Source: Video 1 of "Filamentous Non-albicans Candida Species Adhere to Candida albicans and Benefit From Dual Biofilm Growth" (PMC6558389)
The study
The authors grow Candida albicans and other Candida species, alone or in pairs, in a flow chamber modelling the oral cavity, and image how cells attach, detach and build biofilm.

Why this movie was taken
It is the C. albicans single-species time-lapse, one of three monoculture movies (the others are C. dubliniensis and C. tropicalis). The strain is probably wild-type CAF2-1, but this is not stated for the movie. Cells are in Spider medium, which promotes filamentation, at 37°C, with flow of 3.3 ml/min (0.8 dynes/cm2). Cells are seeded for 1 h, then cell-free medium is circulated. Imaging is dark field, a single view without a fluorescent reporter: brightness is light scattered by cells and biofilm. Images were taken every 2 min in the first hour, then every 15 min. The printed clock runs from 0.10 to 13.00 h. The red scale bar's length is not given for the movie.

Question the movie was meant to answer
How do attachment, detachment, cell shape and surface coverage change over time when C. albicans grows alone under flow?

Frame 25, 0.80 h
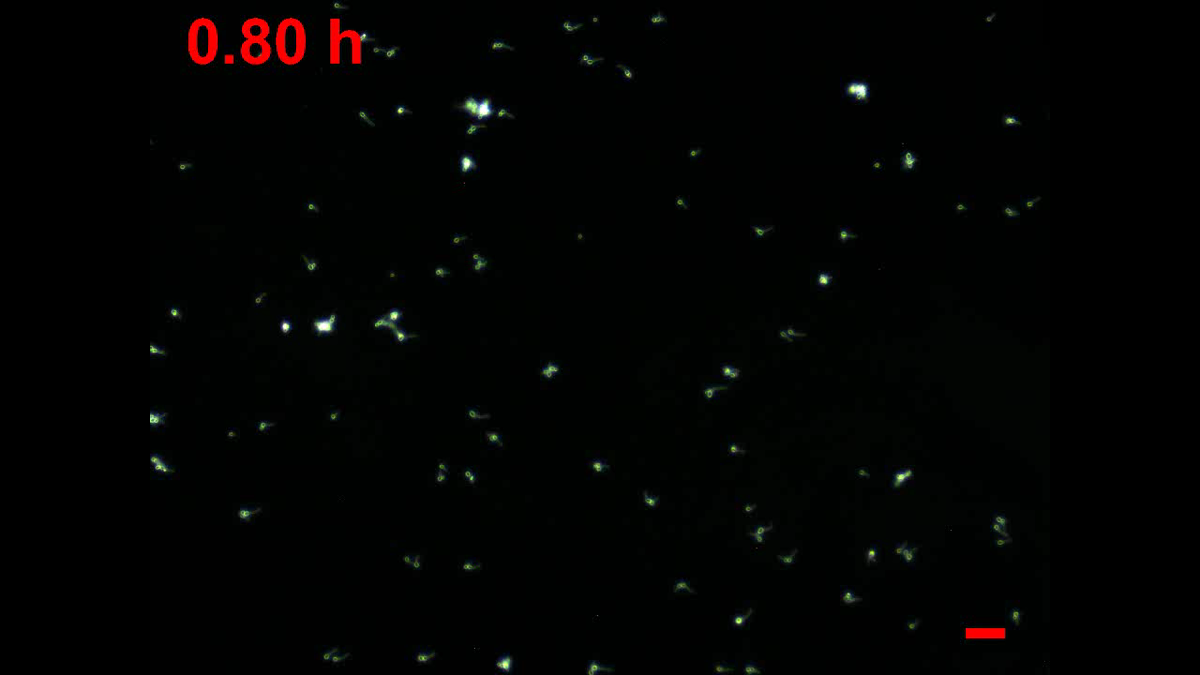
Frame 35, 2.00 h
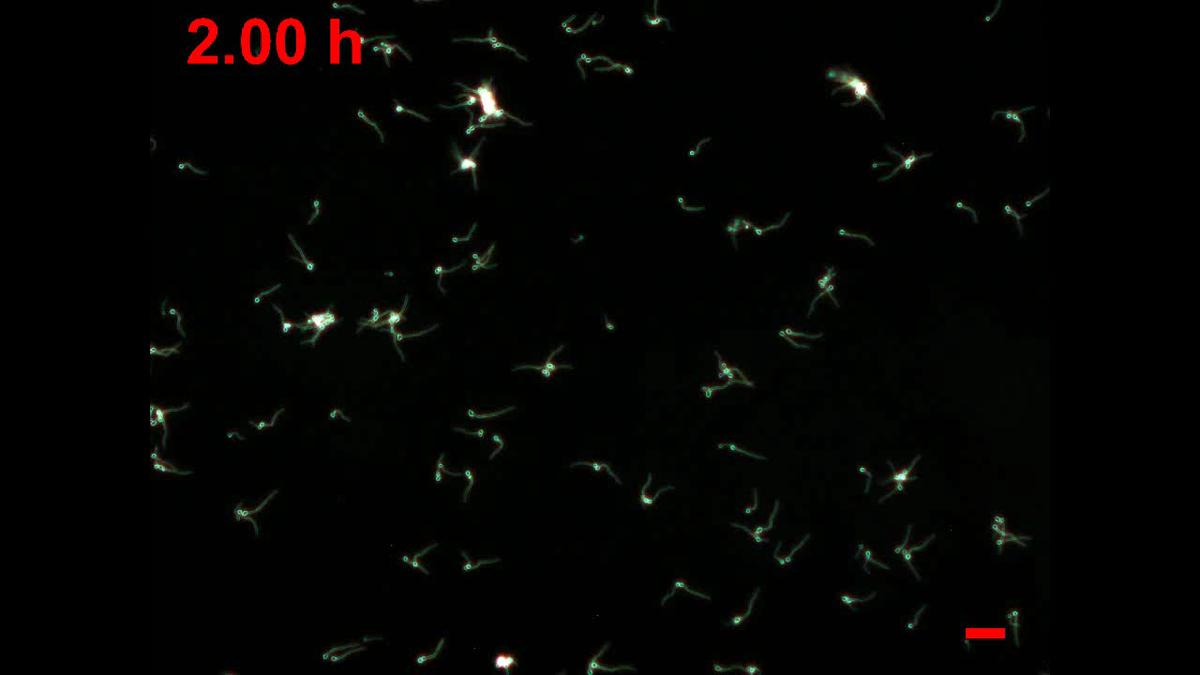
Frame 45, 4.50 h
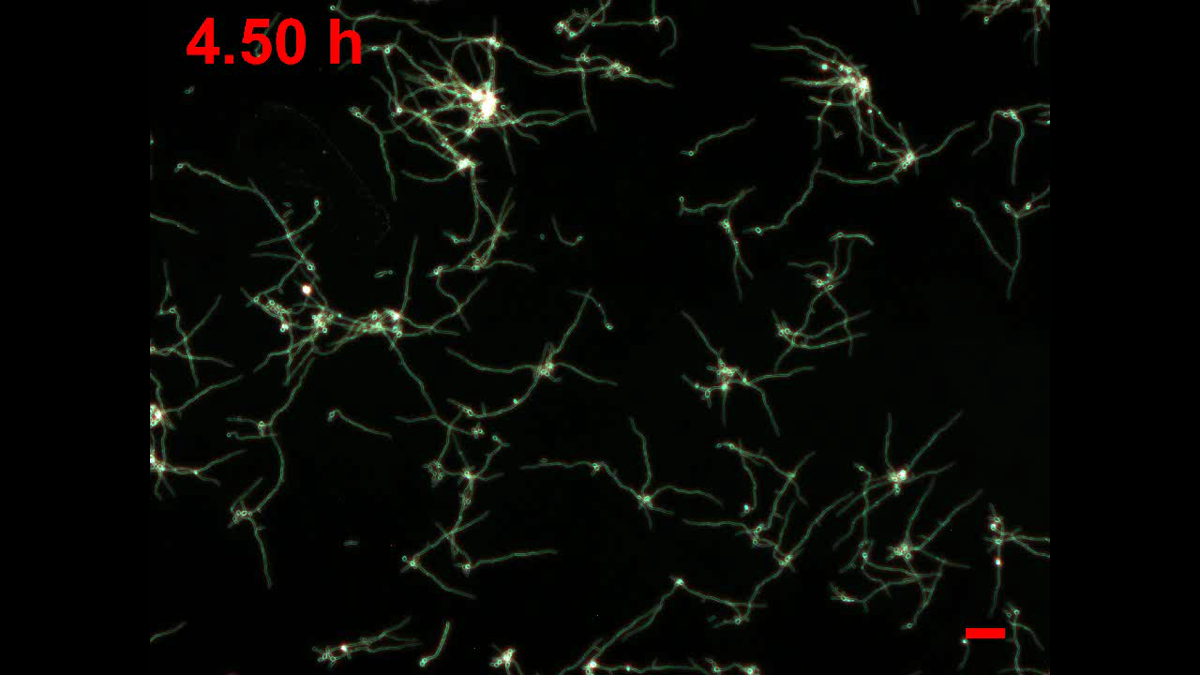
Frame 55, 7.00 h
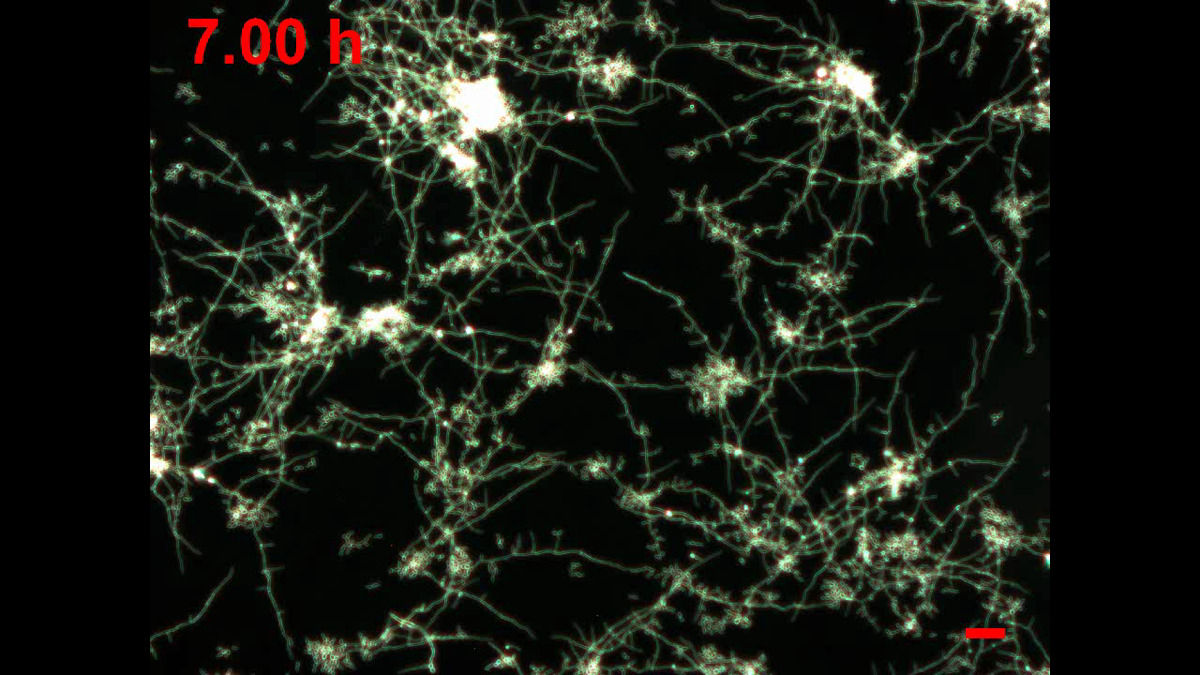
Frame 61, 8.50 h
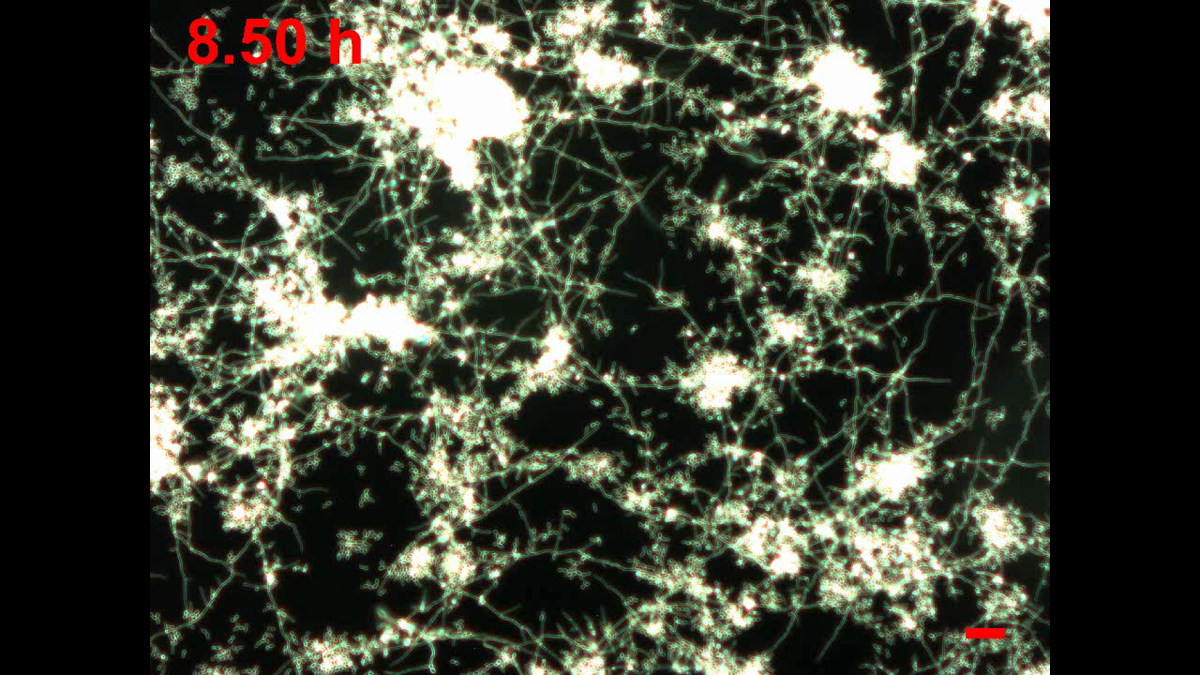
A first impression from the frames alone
A very small seeding-phase cell waits, then founds a chain of elongated cells without making a true hypha. Seen: a tiny, weakly scattering body settles by 0.60 h, clearly smaller and dimmer than the ring-like yeast around it. It holds almost the same position for hours. It stays a dot while neighbours germinate, is a short rod by about 2.25 h and a pair or short chain by 3.75-4.25 h. It becomes a longer, branched chain of elongated cells by 5.5-7.0 h, and at 8.50 h it is still a compact chain while neighbours are long hyphae. A second dim body, right of the largest colony and in place since about 0.17 h, may behave the same way. Known: hyphal commitment in C. albicans depends on growth state and signalling. Inference: a small or unbudded daughter may need to reach a size or nutrient threshold before growing, and may then have missed the hyphal window. It could also be a stable non-filamenting variant or a contaminant. This matters because it weakens the summary's idea that only cells settling after seeding take the yeast-like route: this one arrived with the founders and met the same fresh medium.

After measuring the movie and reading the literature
Small seed cell sprouts late, grows stubby chain
One of the two smallest Candida albicans cells followed from landing sprouted late and grew into a short, thick chain instead of a long filament, but the other sprouted late and still made a long filament, so small size goes with the delay and does not by itself set the final form.

No stain, reporter or recovered cell exists here, so cause and species are untested. What can be seen is one cell's history. A yeast landing during seeding normally sends out a germ tube and becomes a long hypha. In this movie 1 of 15 measured single founders did not.

It appears at frame 17 and keeps one position until the field crowds, so one cell is followed throughout. At landing it was 3.86 px across against 5.10 +/- 0.31 px for 12 references. At 2.0 h its length was 7 px or less against 18-30 px. The first reader had it a dot until about 2.25 h; a thin stub is visible before 1.75 h. It hardly lengthened from 2.5 to 4.25 h while its far end swelled to 5.0-5.6 px beyond a narrow neck. Clean hyphae are mostly 3.0-3.6 px, though locally 4-5 px. Together these fit a pseudohypha or chain of elongated yeast better than a slow hypha.

The second body offered as a repeat is not one: also small and late, it grew a long hypha. By integrated light and area it was the smaller of the two. So small size goes with late sprouting in 2 of 2, but with the chain form in 1 of 2. Across 14 singles diameter and 2 h length correlate (0.70, p = 0.005), but without those two only weakly (0.52, p = 0.08). Three later-landing cells grew normally, so late landing is not the reason.

In the mixed-species movies, scored by eye, 2 of about 32 labelled C. albicans objects in Video 4 and 1 of about 17 in Video 5 clearly made no long hypha while followed, and others were ambiguous. They were budded or ordinary-sized and grew beside another species. They show that seeding-phase founders can take a non-hyphal route, not that small ones do. The exact small-dot history was seen in none of four other movies.

The parts of the paper I read and Figure 3 do not report this; the text says all adherent C. albicans cells had begun germ tubes by the end of attachment. The delay is known: small sorted wild-type cells germinate late. The missed-window idea is also published. What is left as new is a single case history.

My reading, inferred, is that a small yeast sprouted late and then failed to sustain hyphal growth. A budding-stage cell, a variant or a contaminant remain possible. Measuring size and bud state of many labelled founders every 2 min, scored blind, would decide it.

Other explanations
A. Cell-cycle position: already budding or past Start at 37 C, so it made an elongated bud. For: clear non-hyphal red founders in Videos 4 and 5 look budded at landing; narrow neck. Against: no bud resolved on body 1 for about 30 min, though one under 2 px would be missed. About 25%.
B. Contaminant or other species: for, the chain resembles C. tropicalis and dark field shows no species. Against: thin germ-tube-like stub, and a similar route in a few labelled C. albicans founders. About 10%.
C. Stable non-filamenting or damaged variant: for, slow for hours. Against: later grows and branches actively (frames 46-61). Not testable. About 10%.
D. Slow true hypha: against, stalled length and swelling beyond a narrow neck; some hyphae do reach 4-5 px locally. About 5%.
E. Tracking error, dirt or replacement: in effect excluded; it appears at frame 17, grows and holds position, while a fixed speck in Video 2 never changes.
F. Late arrival: against, 3 of 3 later-landing singles grew normally.

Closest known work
NEAREST: PMC9130707 (passages read). Small wild-type cells isolated by sorting germinate late; credits Chaffin and Sogin 1976, which I did not open. Same: small means late. Differs: batch culture, population scoring, no flow, no fate of single cells.
PMC3139633 (passages read): initiation and maintenance are separate; the commitment window is offered to explain mixed yeast and hyphal cells in one culture. Same: the "missed window" idea. Differs: population and molecular data; no founder-size link in the passages read.
PMC7161696 (passages read): pseudohyphae wider, constricted at the neck, uneven in width.
PMC5715965 (passages read): same flow system; mixed yeast, hypha and pseudohypha base layer, attributed largely to budding from hyphae.
PMC6707306 (passages read): cells attach mostly as yeast, occasionally as pseudohyphae.
LEFT AS NEW: one time-lapse history, in flow, of one small founder that sprouted late and became a chain.

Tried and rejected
Replacement of the early speck: rejected by position. Late landing: rejected by 3 later-landing cells. Second body as a repeat: rejected, it makes a hypha. Size alone setting fate: not supported; body 2 and the smallest interior red body in Video 4 make hyphae. Automatic onset times set aside: threshold depends on landing area, focus shifts at frames 30-31, blobs merge. The (913,624) width profile discarded: straight-axis fit left the curved cell. The first draft's "at least four" non-hyphal founders in Videos 4 and 5 is cut to 3 clear ones. Not run: blinded scoring, size of red founders against fate, Video 2 founder sizes.

